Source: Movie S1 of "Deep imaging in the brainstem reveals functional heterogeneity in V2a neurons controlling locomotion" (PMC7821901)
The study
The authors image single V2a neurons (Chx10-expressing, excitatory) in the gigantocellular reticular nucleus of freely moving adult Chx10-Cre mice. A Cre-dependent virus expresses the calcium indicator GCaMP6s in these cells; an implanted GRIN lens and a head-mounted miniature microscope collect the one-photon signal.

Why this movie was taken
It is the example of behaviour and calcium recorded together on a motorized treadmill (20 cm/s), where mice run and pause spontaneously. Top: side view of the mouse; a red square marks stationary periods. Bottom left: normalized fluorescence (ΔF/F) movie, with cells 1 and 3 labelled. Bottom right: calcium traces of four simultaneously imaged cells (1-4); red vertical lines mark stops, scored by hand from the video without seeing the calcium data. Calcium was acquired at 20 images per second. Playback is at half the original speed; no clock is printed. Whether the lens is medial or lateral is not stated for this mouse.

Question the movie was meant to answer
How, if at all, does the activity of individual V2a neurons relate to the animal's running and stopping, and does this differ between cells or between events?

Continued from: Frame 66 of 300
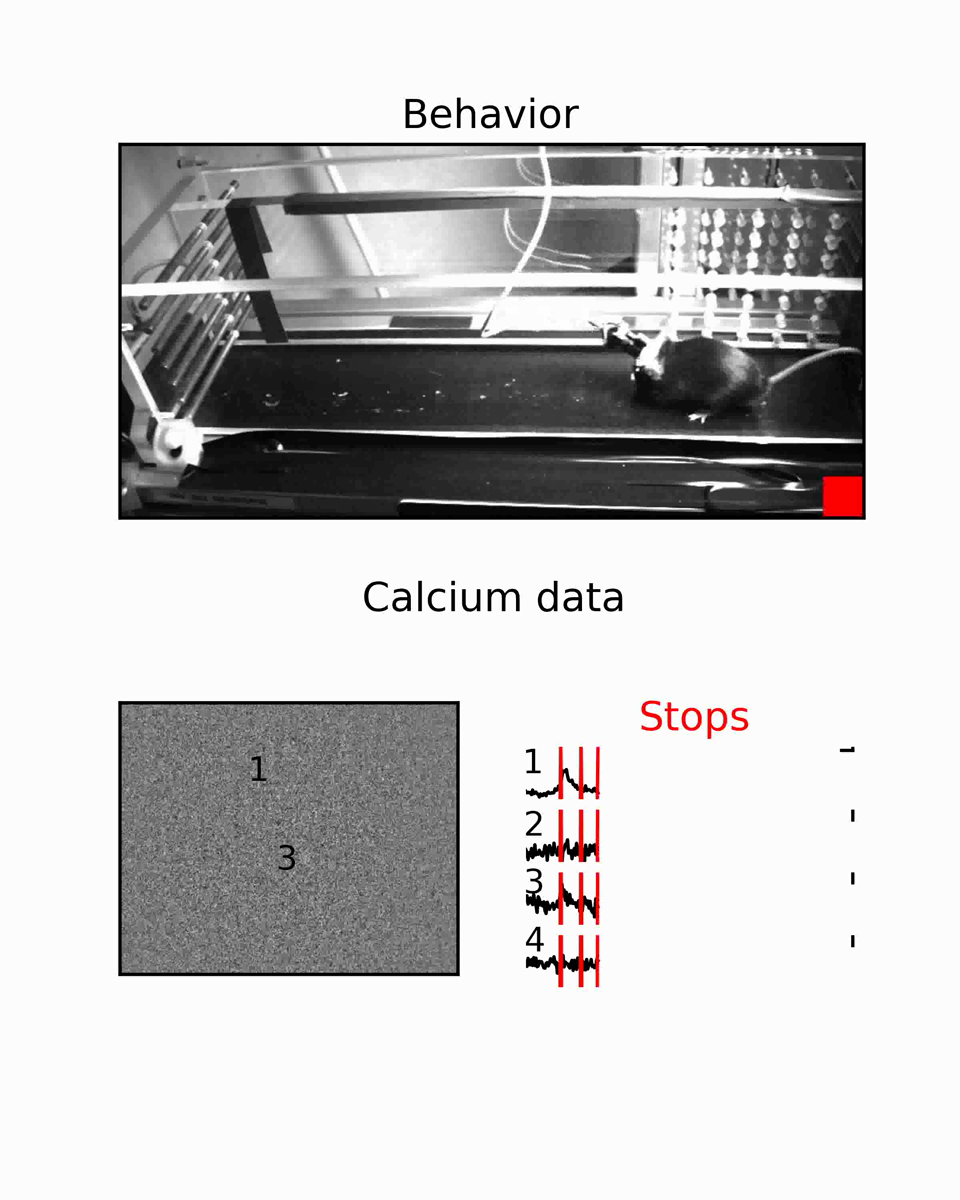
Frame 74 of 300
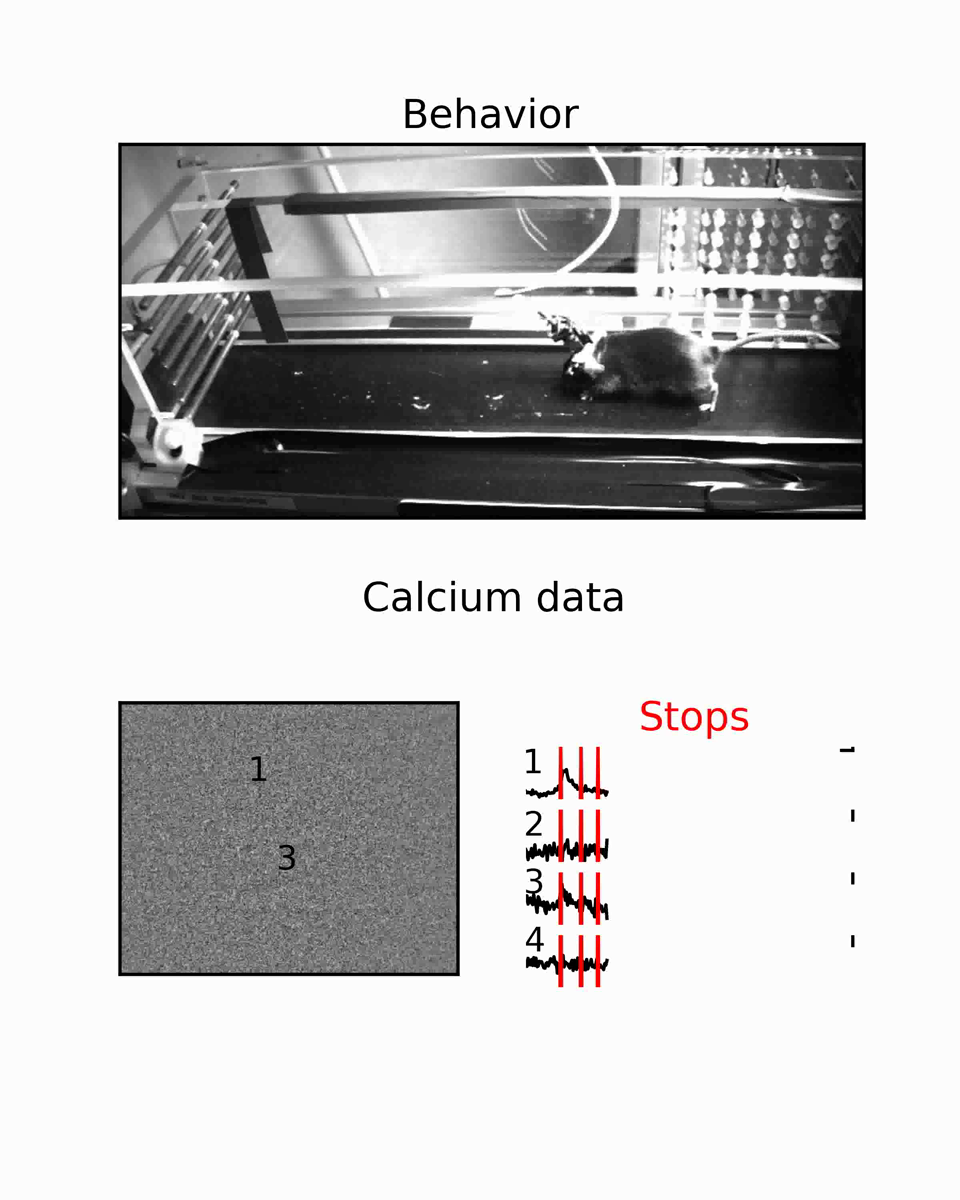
The third halt ends without recruiting cell 1, and the mouse's spinal stepping circuits start cycling again. During the pause the belt carries the animal backward and its head rises. The stationary marker then clears as the hindlimb extends behind the body. The limb swings forward and returns through stance while the mouse gains ground, so the push-off and swing are those of a full restart.

Cell 1 stays flat for longer after this stop than it took to peak after the first, so the missing response is no longer plausibly GCaMP6s lag. It has now burst at only one of three scored stops, which argues against an obligatory stop command from this cell, though other unimaged V2a neurons could have fired.

Cell 3 partly recovers, then dips again during the forward push, as it did in the previous one. Reduced firing during vigorous stepping is possible, but cell 2 flicks upward at the same moment, and brain movement could shift both signals. Neither change amounts to a clear transient.

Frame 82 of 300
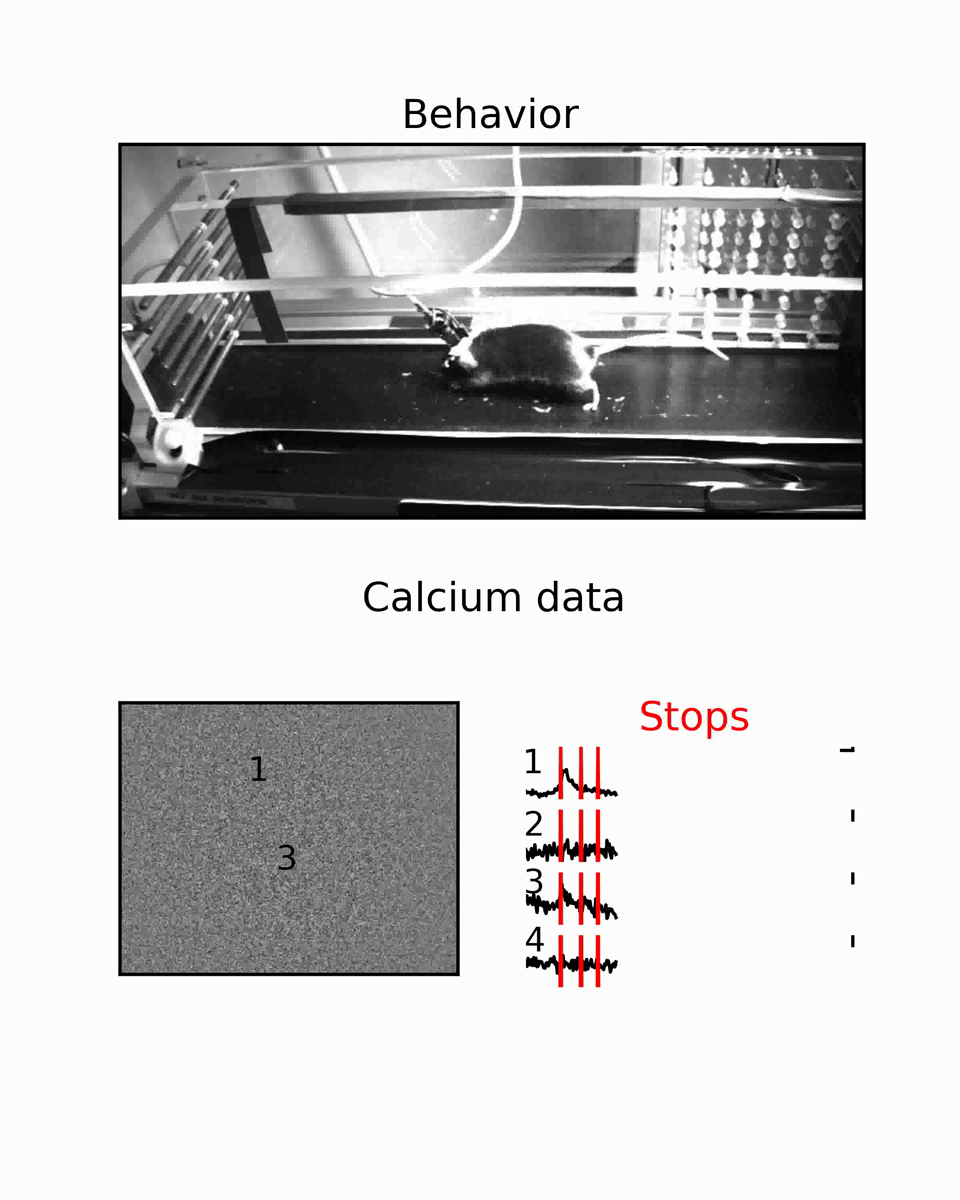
The mouse's spinal stepping circuits now drive vigorous locomotion, with no new stop scored. A hindlimb extended behind the body swings forward under the trunk, returns through stance, then swings and extends again. These roughly two cycles carry the animal well forward against the belt, so it is running faster than the belt rather than merely keeping pace.

None of the four V2a neurons produces a clear calcium transient during this stronger drive. Cell 1 stays near baseline, which further separates its single burst from running speed or effort. Cell 2's earlier upward flick has subsided into jitter, so it was probably noise or movement.

Cell 3 recovers briefly, then drifts down again, remaining slightly below its early level as running continues. Lower firing during fast stepping is possible, but the drop is close to its noise, and bleaching, residual decay or brain movement could also contribute. A rise at a later stop would strengthen the case for state-dependent firing.

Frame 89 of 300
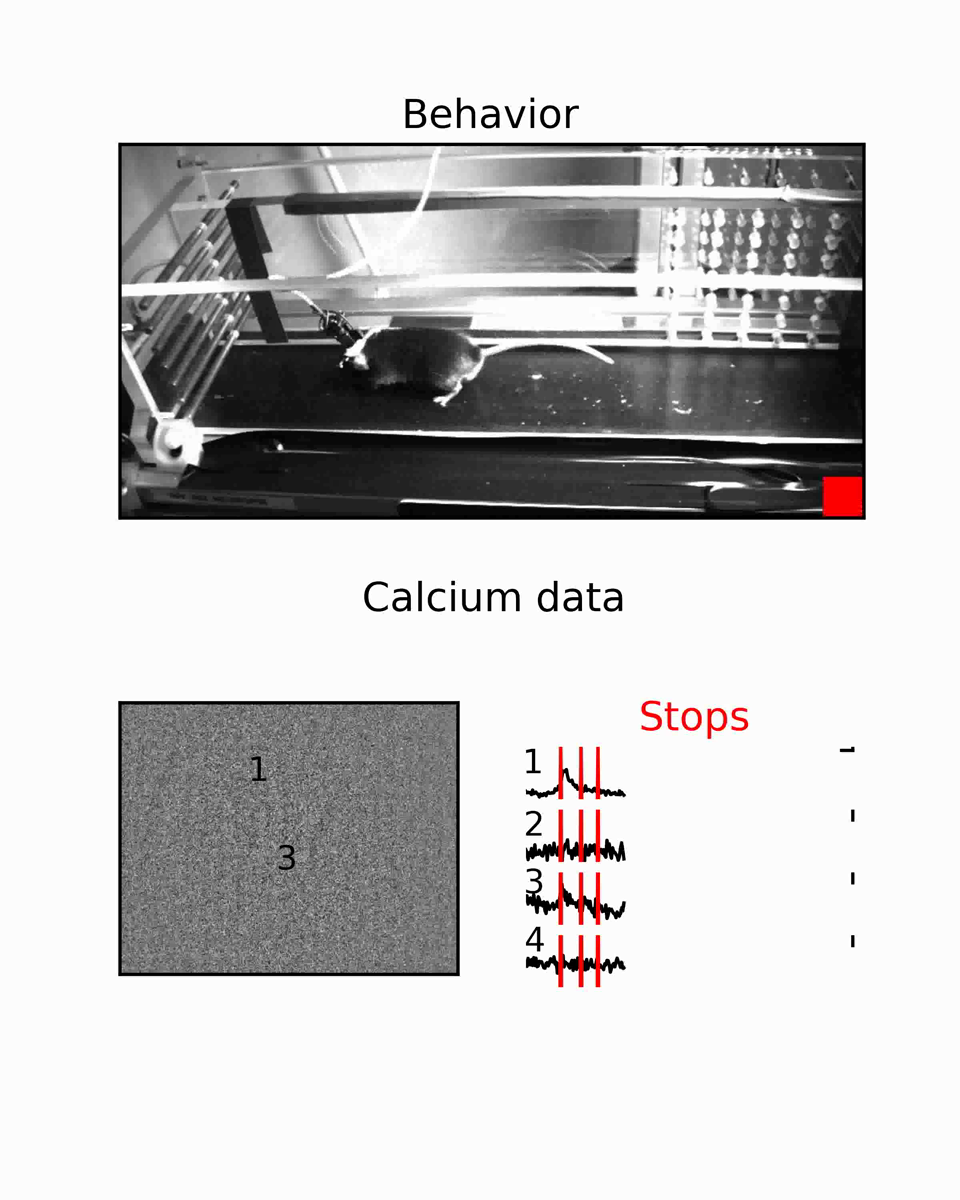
The mouse keeps running faster than the belt and then begins a fourth scored stop, this time from vigorous locomotion near the front of the treadmill. One hindlimb swings forward under the trunk, passes back through stance to full extension and swings forward again. As the stationary marker appears, that foot is planted and moving back with the belt, while the body has almost stopped gaining ground. Spinal drive is probably ending during this stance, although the backward drift that would confirm a halt is not yet visible.

Cell 1 stays flat up to the stop, unlike at the first halt, when it was already climbing. Cell 3 edges up from its low level, but only within its recent range, and cell 2 swings both ways within its jitter. Faint texture returns to the ΔF/F image, so movement could contribute to both. With GCaMP6s lag, a burst beginning now would still be hidden, so the next second or so will test whether stopping from a fast run recruits cell 1 or raises cell 3.

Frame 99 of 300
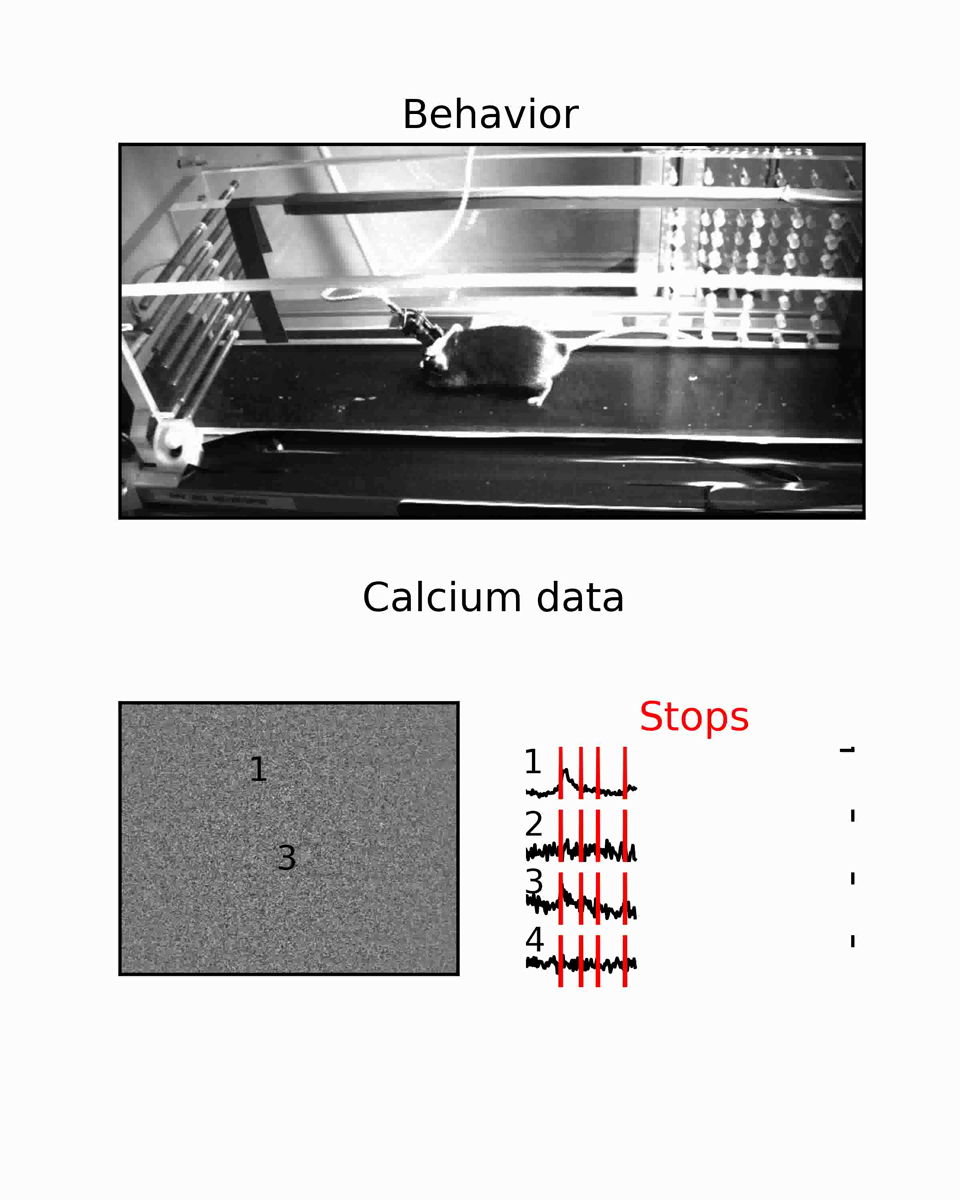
The fourth halt is now confirmed, and cell 1 responds to it weakly. The hindlimb holds nearly the same posture while the belt carries the mouse backward, so its spinal stepping circuits have briefly stopped cycling, even straight from a fast run. The drift continues after the stationary marker clears. The hindlimb then swings forward and returns to an extended stance, and the backward drift largely ends, so stepping has resumed.

Cell 1 rises within a few frames of this stop to about 30% of its first peak, though no spot emerges in the ΔF/F image. It reaches that level while the limbs are still held, several frames before the first swing, so restarting movement is a poor explanation. A short, low-rate discharge at the halt is more likely. This pause lasted nearly as long as the first one, so neither fast entry nor pause length is enough to recruit cell 1 strongly.

Cell 3 does not rise as it would if its firing increased at each stop. It stays low, which weakens the idea that running alone suppresses it and leaves bleaching or baseline drift plausible. Cells 2 and 4 stay within jitter.

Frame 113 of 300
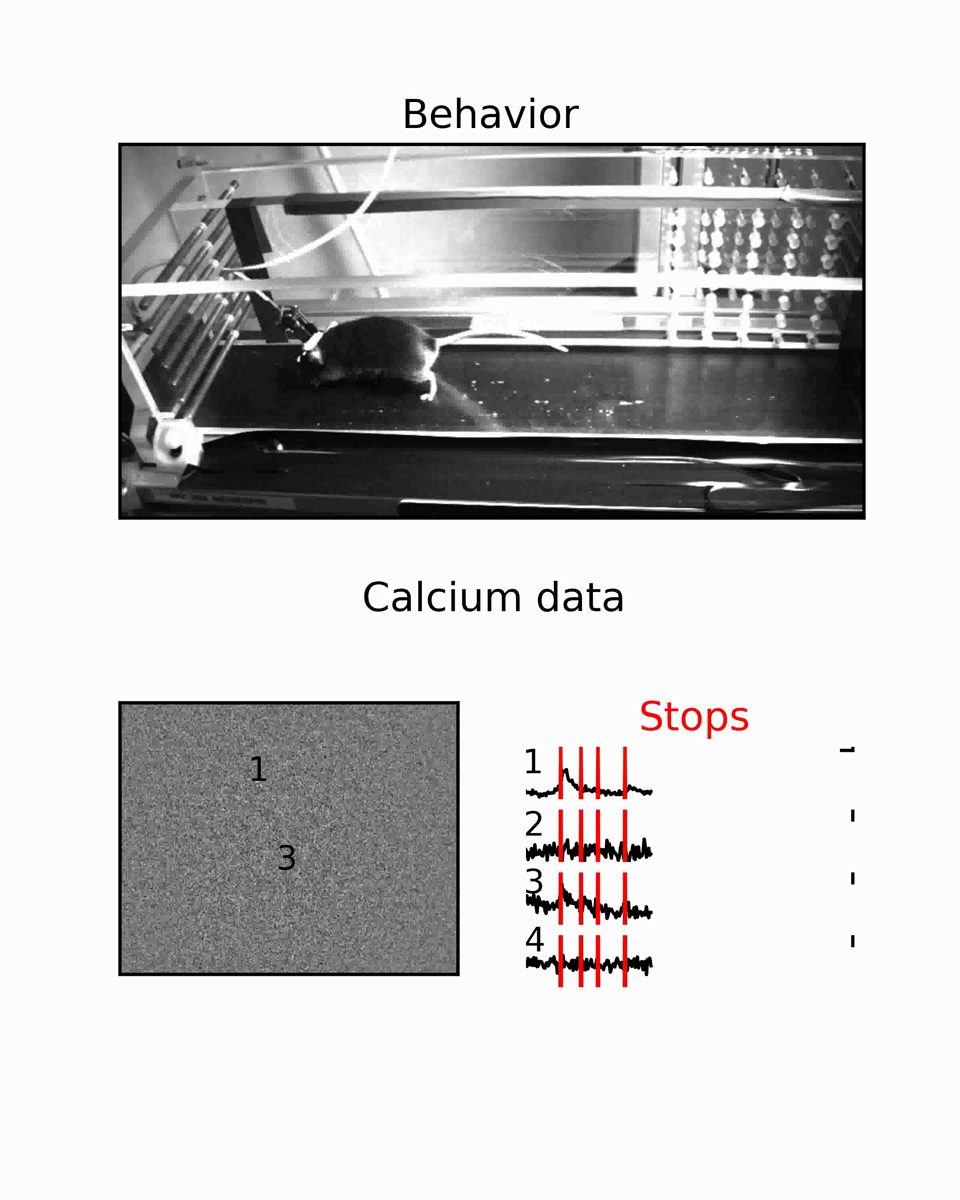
The mouse's spinal stepping circuits return to sustained, vigorous locomotion, with no new stop scored. The animal gains little ground at first, then the hindlimbs swing forward under the trunk and extend back again through about two clear cycles, carrying it toward the front faster than the belt moves.

Cell 1's small rise after the fourth halt fades back to baseline as running strengthens. A movement artefact should instead have grown with the vigour of stepping, so this fits a brief, low-rate discharge at the stop followed by GCaMP6s decay. Cell 1 may therefore be recruited to different degrees at different halts: strongly at the first, weakly at the fourth, and not clearly at the second and third.

Cell 3 stays low, and cell 2's upward flicks during running do not build into a transient. Cell 4 only jitters, so none of these cells shows calcium activity that follows locomotor drive.

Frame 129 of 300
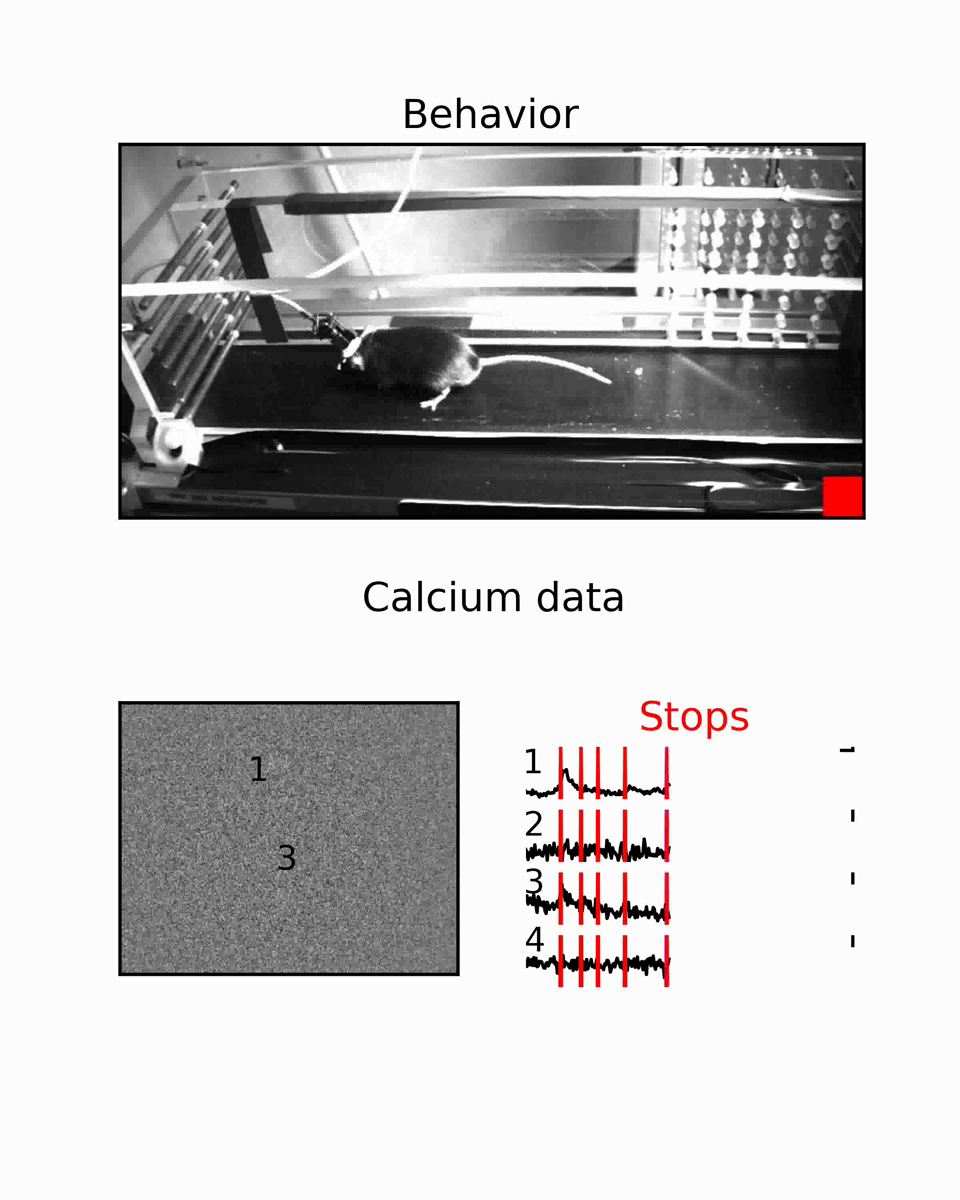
The mouse keeps its spinal stepping circuits cycling until a fifth scored stop, which again follows active running near the front of the treadmill, and cell 1 steps up as it is scored. The animal loses a little ground while a hindlimb swings under the trunk and passes back through stance to extension. It then pushes forward again, and the hindlimb is under the body when the stationary marker appears. The posture then barely changes while the belt carries the mouse backward, which confirms that stepping has ceased.

Cell 1 drifts only slightly during the running, then jumps within a frame or two of the stop to about 30–40% of its first peak and begins to ease. No clear spot has emerged in the ΔF/F image. The rise is smaller than at the first halt but larger than the running fluctuations, so cell 1 probably fired briefly at stop onset, and more firing could still be hidden by GCaMP6s lag. Cell 3 stays low, with no increase yet at the stop. Cells 2 and 4 swing briefly, cell 4 downward near the end, without any sustained calcium change.

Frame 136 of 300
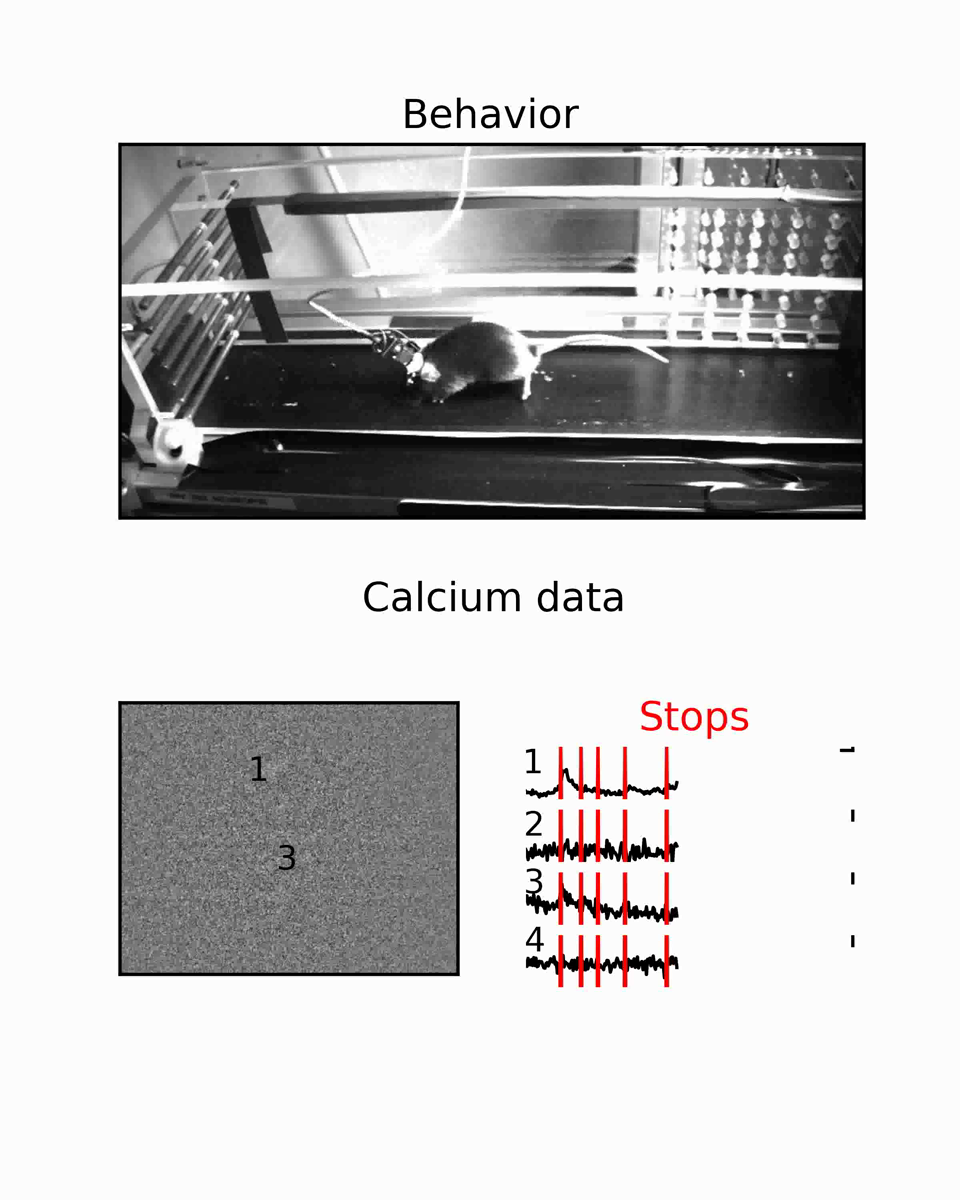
The mouse makes one short, weak step out of the fifth halt and then loses ground again, while cell 1 begins a second climb on top of its small response to the stop. As the stationary marker clears, the hindlimb swings slightly forward and the backward drift briefly stalls. The foot then passes back through stance beneath the rump, the back arches and the belt carries the animal rearward. Spinal stepping circuits have therefore restarted only tentatively, and no further swing is visible.

Cell 1 eases after its jump at the stop, then turns upward again as stepping falters, with perhaps a faint brightening beside its label. The signal is still well below the first burst. Two rises suggest two episodes of firing, one at the scored stop and one now. The second may go with the faltering restart, the arched posture or a coming halt. Cell 3 may also edge up, and cell 2 fluctuates, but both stay within jitter, so movement or noise remains possible.

